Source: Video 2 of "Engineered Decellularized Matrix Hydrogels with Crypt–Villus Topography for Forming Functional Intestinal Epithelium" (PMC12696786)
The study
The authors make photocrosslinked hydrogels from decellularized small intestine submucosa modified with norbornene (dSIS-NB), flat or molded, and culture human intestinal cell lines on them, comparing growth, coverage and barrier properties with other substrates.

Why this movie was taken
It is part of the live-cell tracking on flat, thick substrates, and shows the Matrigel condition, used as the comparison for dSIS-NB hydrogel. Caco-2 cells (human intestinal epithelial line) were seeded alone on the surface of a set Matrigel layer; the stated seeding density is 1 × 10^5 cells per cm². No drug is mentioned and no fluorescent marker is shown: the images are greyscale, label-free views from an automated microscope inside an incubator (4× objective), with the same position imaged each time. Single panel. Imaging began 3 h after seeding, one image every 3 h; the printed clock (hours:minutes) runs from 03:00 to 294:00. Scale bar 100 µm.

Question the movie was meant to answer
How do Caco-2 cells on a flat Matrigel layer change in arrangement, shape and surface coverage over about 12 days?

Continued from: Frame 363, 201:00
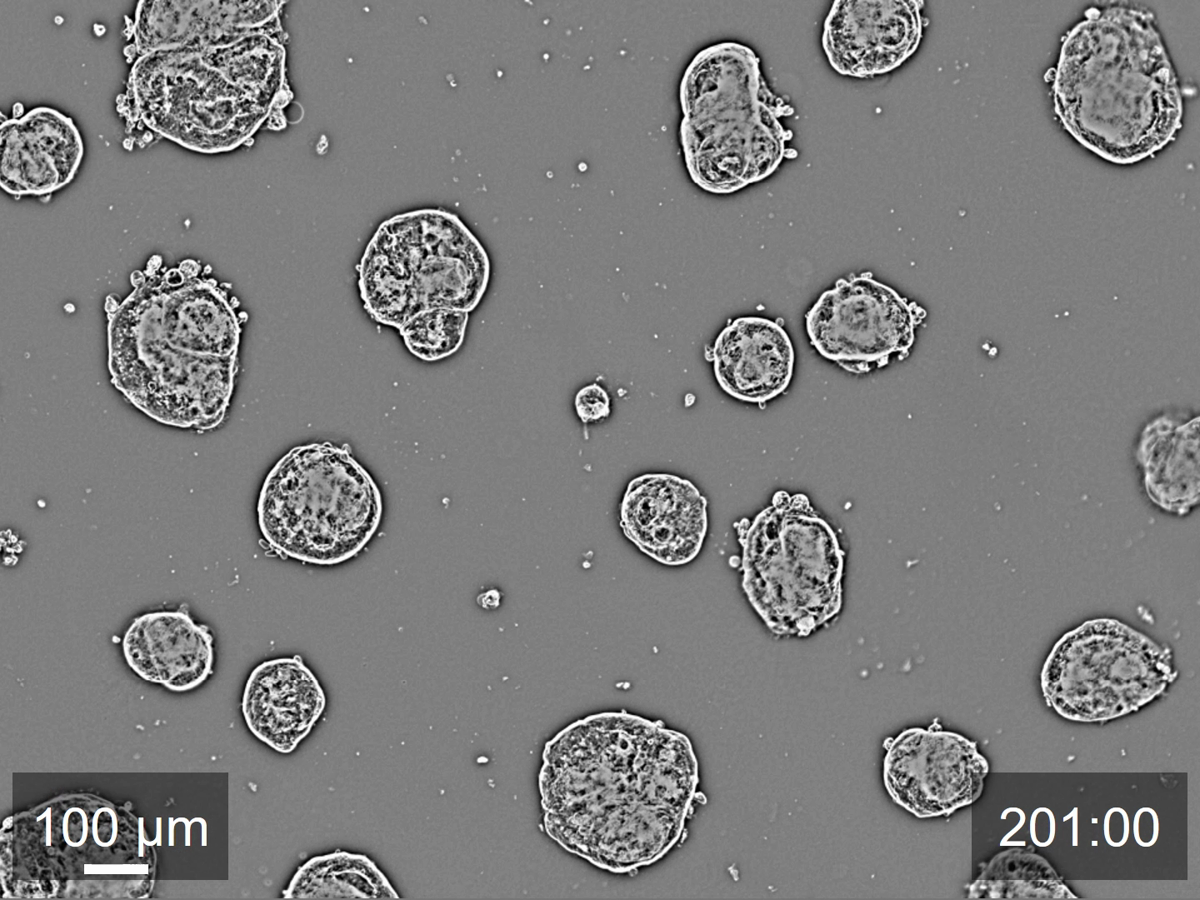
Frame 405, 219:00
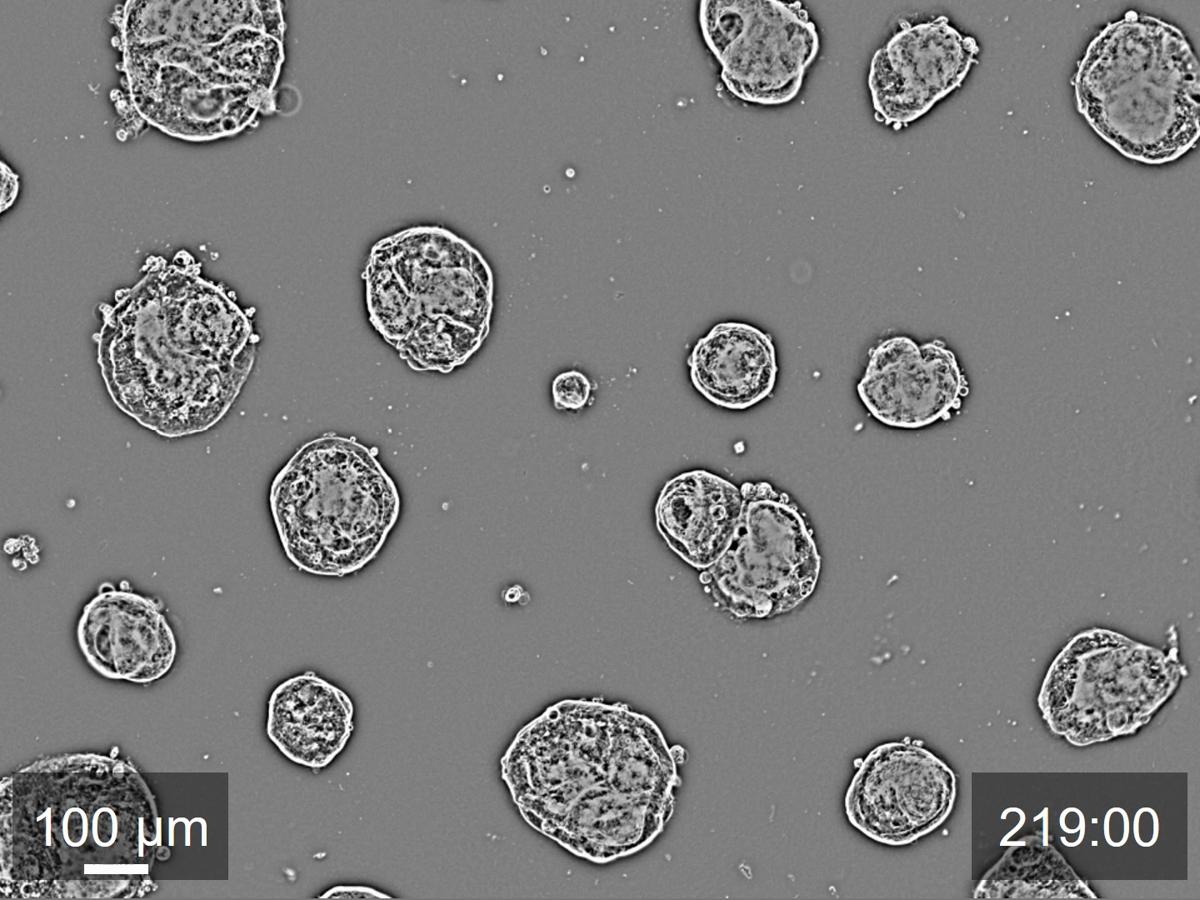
The colonies are still fusing, but being close no longer guarantees union. Right of centre, the smaller and larger bodies cross their last 55 µm of bare gel, touch by 216 h and flatten into a broad interface by 219 h, as expected when E-cadherin contacts spread. Two other close pairs part without joining: above them, a gap opens from about 30 to 130 µm, and at lower left from about 60 to 165 µm. This weakens a simple picture of mutual attraction; each colony probably follows the net of several pulls plus its own motility.

Left of the midline, the recent small partner loses its notch and is absorbed into one rounded outline, though inner boundaries remain. The mass below centre again shows internal lobes from 207 h and widens to about 275 µm, so I called its seam nearly lost too soon.

The smaller central partner shows a ring around 50 µm wide from about 207 h, a vacuole, fold or possible lumen. No sheet forms.

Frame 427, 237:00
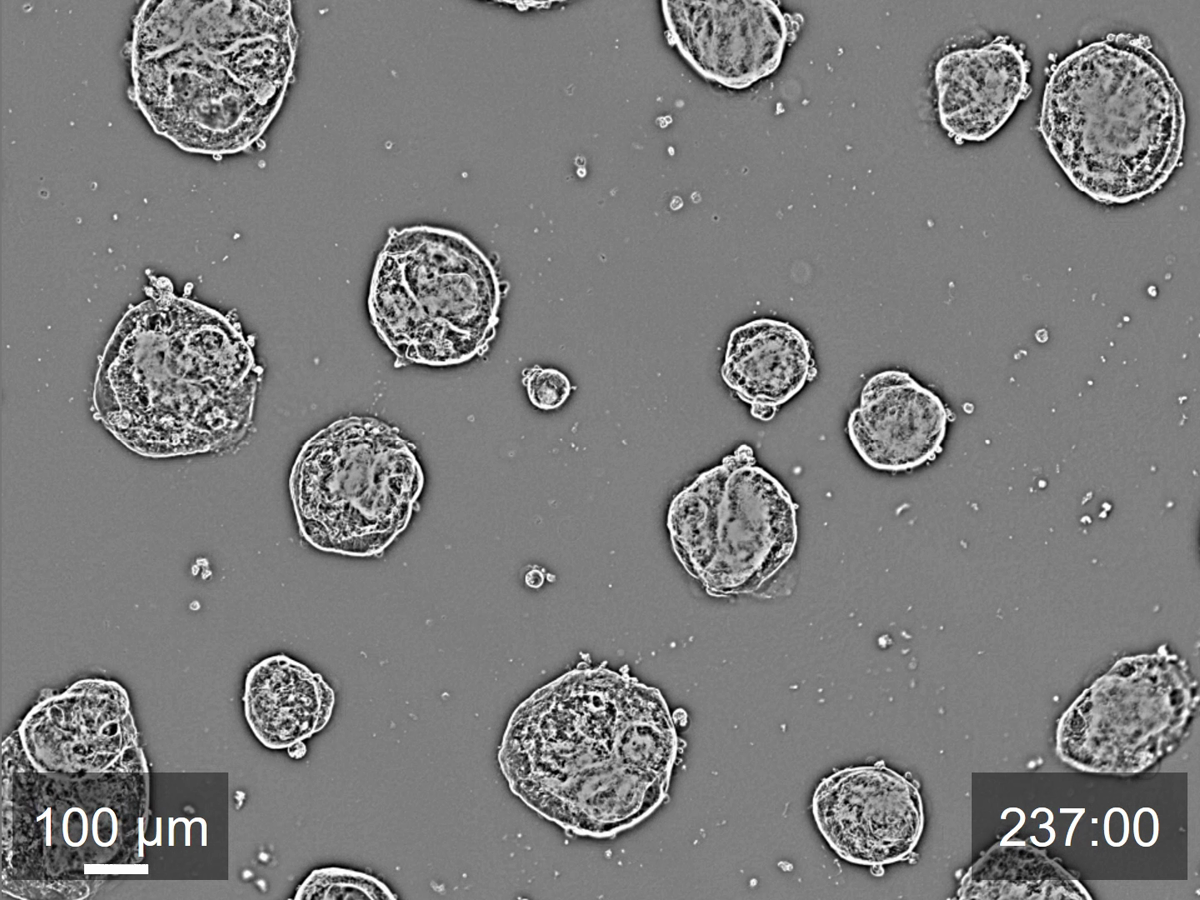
The colonies resume convergence after another burst of cell loss. By 222 h, loose cells and fragments scatter over the gel as some rims thin, repeating the 105 and 174 h events and again fitting a medium change.

Right of centre, the new pair loses its notch by 225 h and shortens from about 300 to 225 µm by 237 h, while its seam persists: edge tension acts faster than cells rearrange. The smaller partner's dark-centred ring fades, arguing against a stable lumen. A faint thin flap remains at the lower rim, perhaps cell material or matrix left as the body draws in.

At upper right, a gap shrinks from about 150 to 20 µm. At lower left, a colony and the large mass close roughly 110 µm. The mass first pushes a granular edge some 40 µm toward the colony by 225 h, so spreading as well as sliding closes this gap; by 237 h the colony, its outline intact, overlaps it. The pair whose gap opened to 130 µm above the fused body is now about 60 µm apart, so that parting was temporary, supporting shifting net pulls. Isolated colonies barely widen; no sheet forms.

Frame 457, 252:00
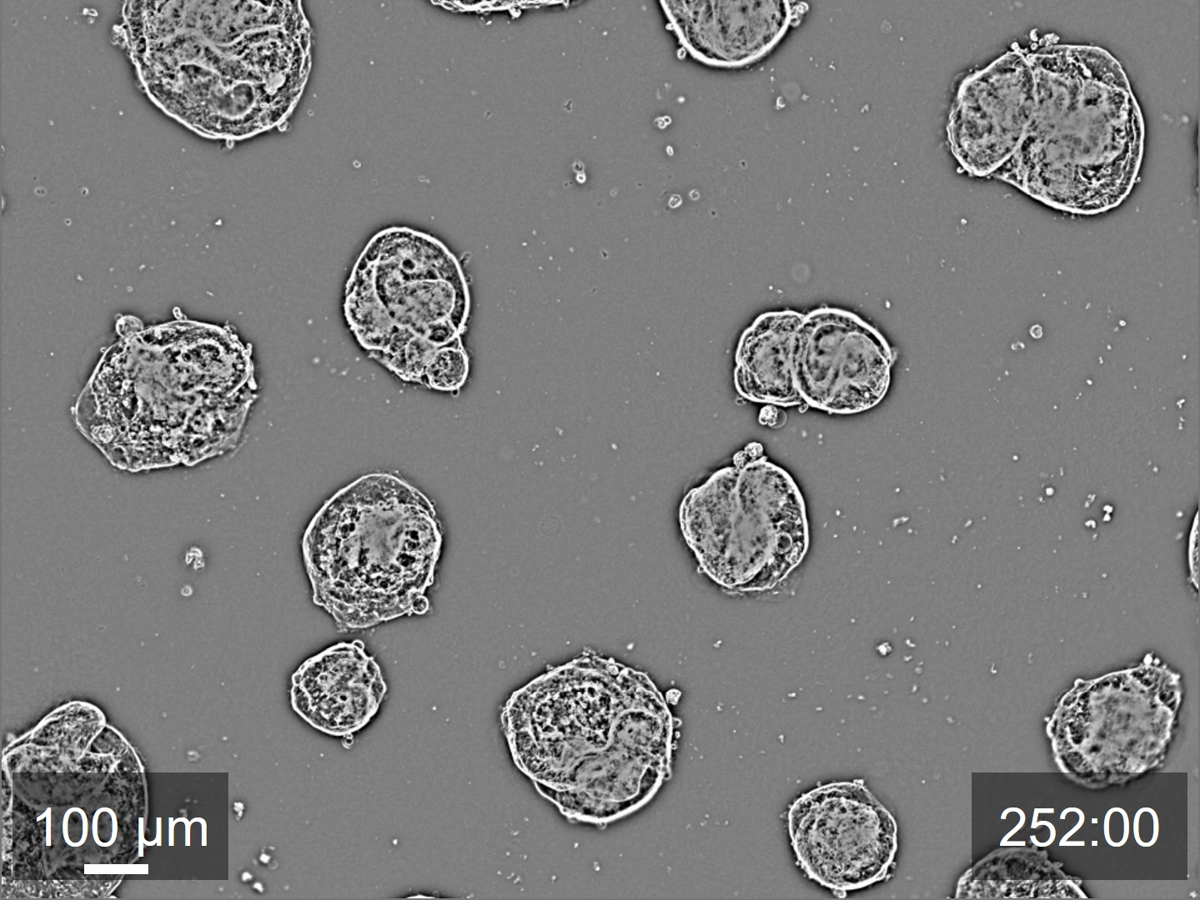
The colonies complete several delayed unions, and even a lone cell is drawn in. Right of centre, the pair that parted earlier touches by 240 h and becomes one body by 252 h, though its notch and sharp seam remain. The upper-right pair joins by 246 h, then widens its interface under one outline.

Left of the midline, a large colony tapers toward a body about 65 µm across. They touch by 243 h and the small one becomes a lobe by 252 h, so the colony deforms as well as slides. Below it, another colony captures a single round cell that crosses well over 100 µm by 249 h, while nearby debris barely shifts. The cell shows no visible protrusions, so local gel strain or weak crawling could explain this, though drift isn't excluded. That colony and its smaller neighbour also shorten their gap from about 180 to under 40 µm. By 252 h it has gained a pale, finely textured margin tens of micrometres wide, including on the side facing that neighbour, probably a flat edge spreading on the gel.

The earlier fused body right of centre keeps its seam, and the largest mass does not widen. Merging, not spreading, still sets size.

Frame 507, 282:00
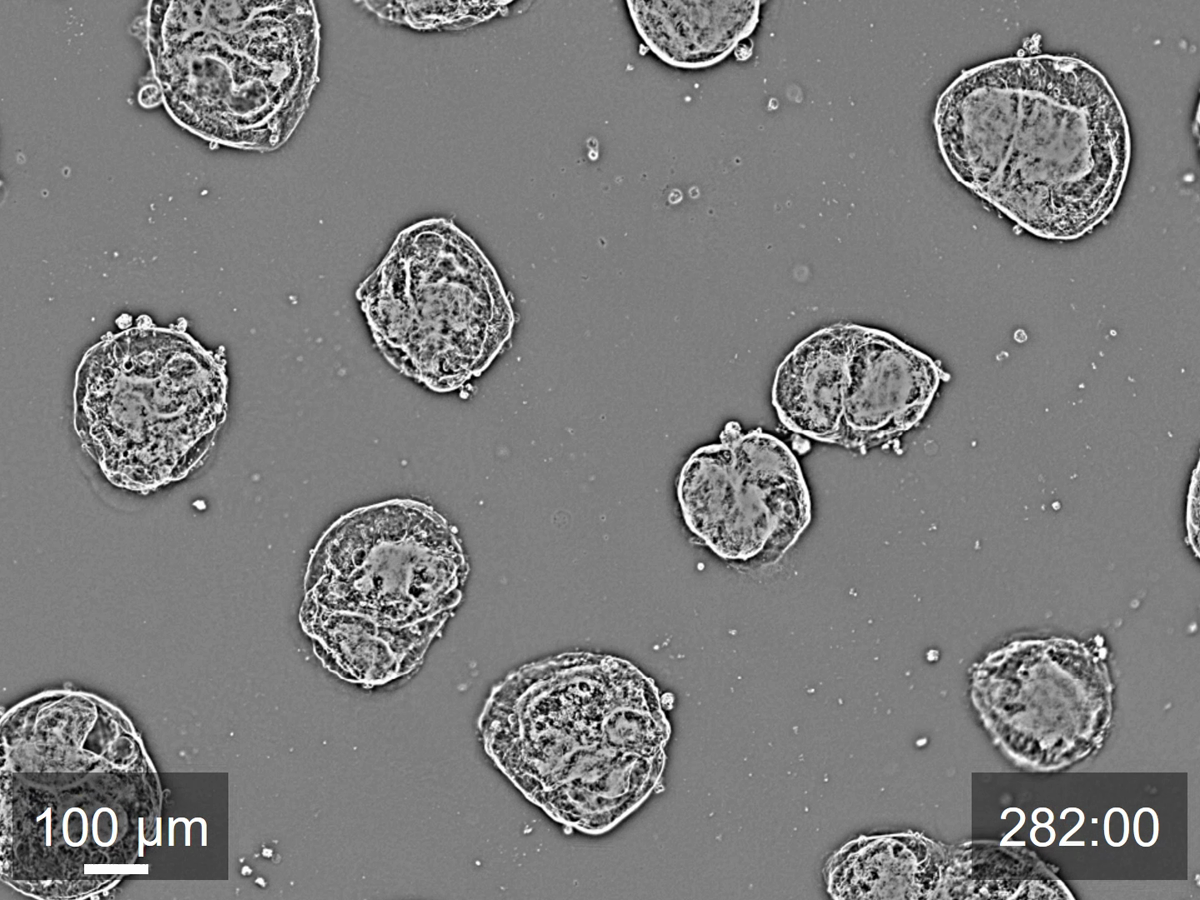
The colonies complete most of their pending unions: outlines smooth while seams inside persist. Left of the midline, the close pair touches by 255 h, is still pinched at 264 h and is one oval by 282 h, shortening from about 350 to 300 µm. A pale, finely textured margin up to about 50 µm wide surrounds much of it by 270 h, probably a flat edge spreading on the gel. The two seamed pairs at right also become smooth ovals, probably because edge tension acts well before cells mix across the old interface.

Contact does not always spread. Right of centre, the fused pair and the body below approach and meet through small round cells by about 270 h, yet show no broad interface at 282 h. Those cells, perhaps dead, may keep healthy E-cadherin surfaces apart.

The upper colony left of the midline absorbs its lobe and rounds up by 261 h, losing about a quarter of the area the joined pair covered at 246 h, then flattens until it covers as much again by 282 h. The leftmost colony swings too, widening past 285 µm by 273 h and drawing in to 240 µm by 282 h. Neither swing needs division; colonies alternately round up and relax onto the gel. A bottom-right pair joins between 273 and 282 h; no sheet forms.

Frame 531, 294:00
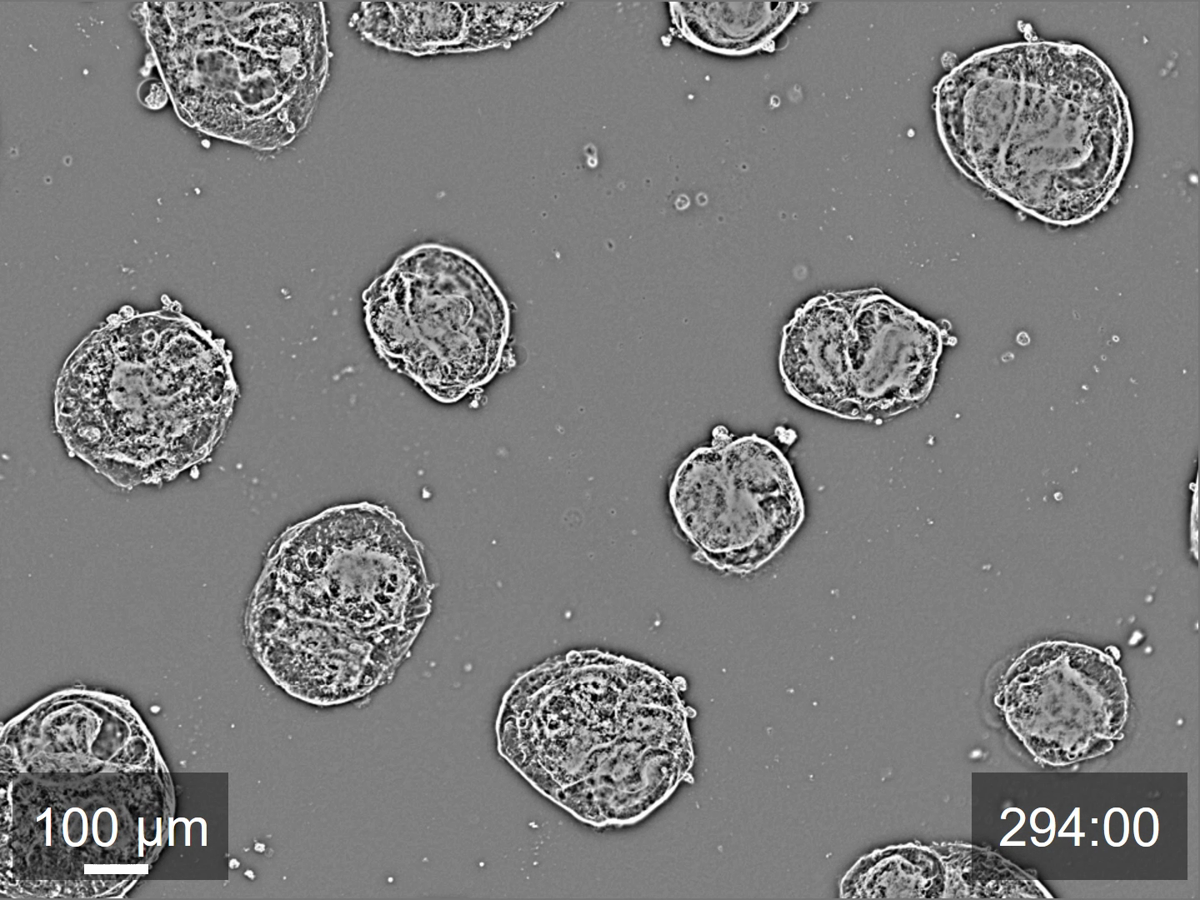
Colony spreading is now uneven, and one tentative union fails. The left colony widens from about 240 to 285 µm without absorbing a neighbour, but this only restores the area it had at 273 h, so it is relaxing from a rounded-up state rather than growing. The one below it also enlarges as its notches smooth, ending about 15% larger than at 273 h with a pale, flat-looking margin; there flattening, division or both could add lasting area. Meanwhile the upper colony left of the midline shrinks slightly, to about 225 by 245 µm. Such swings in both directions fit colonies whose edge tension and grip on the gel are nearly balanced.

Right of centre, the two bodies stay close until about 288 h, then separate; the bridging clump remains beside the lower one. Rim cells touching evidently didn't build firm E-cadherin contact. The upper body stays compact, with its internal boundary still visible.

By 294 h, cohesion, weak grip on Matrigel and repeated fusion have left scattered rounded colonies, many 200-300 µm across, instead of a sheet. About four-fifths of the gel remains bare. Persistent internal curves could be folds, old seams or cavities, so lumen formation remains unproven.

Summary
Caco-2 cells on Matrigel behaved as cohesive droplets that gripped each other better than the gel. At 3 h they were round single cells and loose clumps. By 33 h the clumps had compacted into smooth, nearly round colonies, probably through E-cadherin adhesion and actomyosin tension at the free edge. Growth ran alongside: small colonies touching no neighbour widened by about a quarter by 33 h, kept widening more slowly to about 87 h, and then almost stopped, probably because division slowed, was balanced by loss, or added height.

Fusion then dominated. Colonies slid across bare gel, touched, broadened their contacts and rounded up, so well over 100 bodies at 3 h became roughly 45-50 at 108 h and about 14, counting those cut by the frame, at 294 h. Rim cells loosened on many colonies at once near 105, 174 and 222 h, as a medium change would cause. After about 250 h some colonies gained pale, flat-looking margins and swung between rounding up and spreading; most of that area change was reversible, though one colony ended larger. One tentative union failed after 288 h.

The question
The movie answers this clearly for arrangement, outline and coverage. Arrangement went from many dispersed cells and clumps (03:00) to fewer rounded colonies (108:00, 162:00) to scattered large ones, many 200–300 µm across (294:00). Colonies stayed compact, with no continuous sheet. They covered about 8–9% of the field at 03:00, 15% at 63:00, 17% at 108:00 and 20% at 294:00; later fusion mainly redistributed cells. In the companion movie on dSIS-NB hydrogel, flat patches are present by 45:00, broad sheets by 108:00 and nearly full cover by 270:00, so rounding is not simply what Caco-2 cells do on any gel. Height is unseen, so projected area underestimates thick colonies, and individual cell shape is unresolved inside them. The clock jumps 9 h six times, so events there are timed only loosely. One field, with colonies crossing its edges, cannot give a population growth rate.

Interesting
1. Colonies approached each other across 100–150 µm of bare gel without visible protrusions; the smaller often moved farther, but not always, and some pairs parted. They may pull through strained Matrigel while slipping on it. Movement: confident; mechanism: moderate to low, since drift and crawling remain possible and one large mass did extend its edge toward a neighbour. Test with beads in the gel, myosin inhibition and stiffer or crosslinked gels.

2. Fused outlines often smoothed within hours while seams inside lasted longer, sometimes days. Edge tension may act faster than cells rearrange across the old interface. Timing: fairly confident; cause: moderate. Test by fusing differently labelled colonies, imaging E-cadherin and myosin, and perturbing ROCK.

3. Rings and curves inside colonies came and went. One ring widened from about 50 to 75 µm over 45 h inside captured tissue and then vanished; many large colonies held curved boundaries at 294:00. They could be folds, old seams or cavities. The study's companion 3D view of a stained Matrigel cluster shows a thick, E-cadherin-lined wall of cells curled round an open cleft, with F-actin strongest along parts of its free surface, which favours folding as one real source. A folded epithelium would present its apical surface differently from a flat one. Closed-lumen reading: low confidence; folding: moderate. Test with confocal stacks for ezrin, ZO-1 and laminin, plus a dye-exclusion assay.

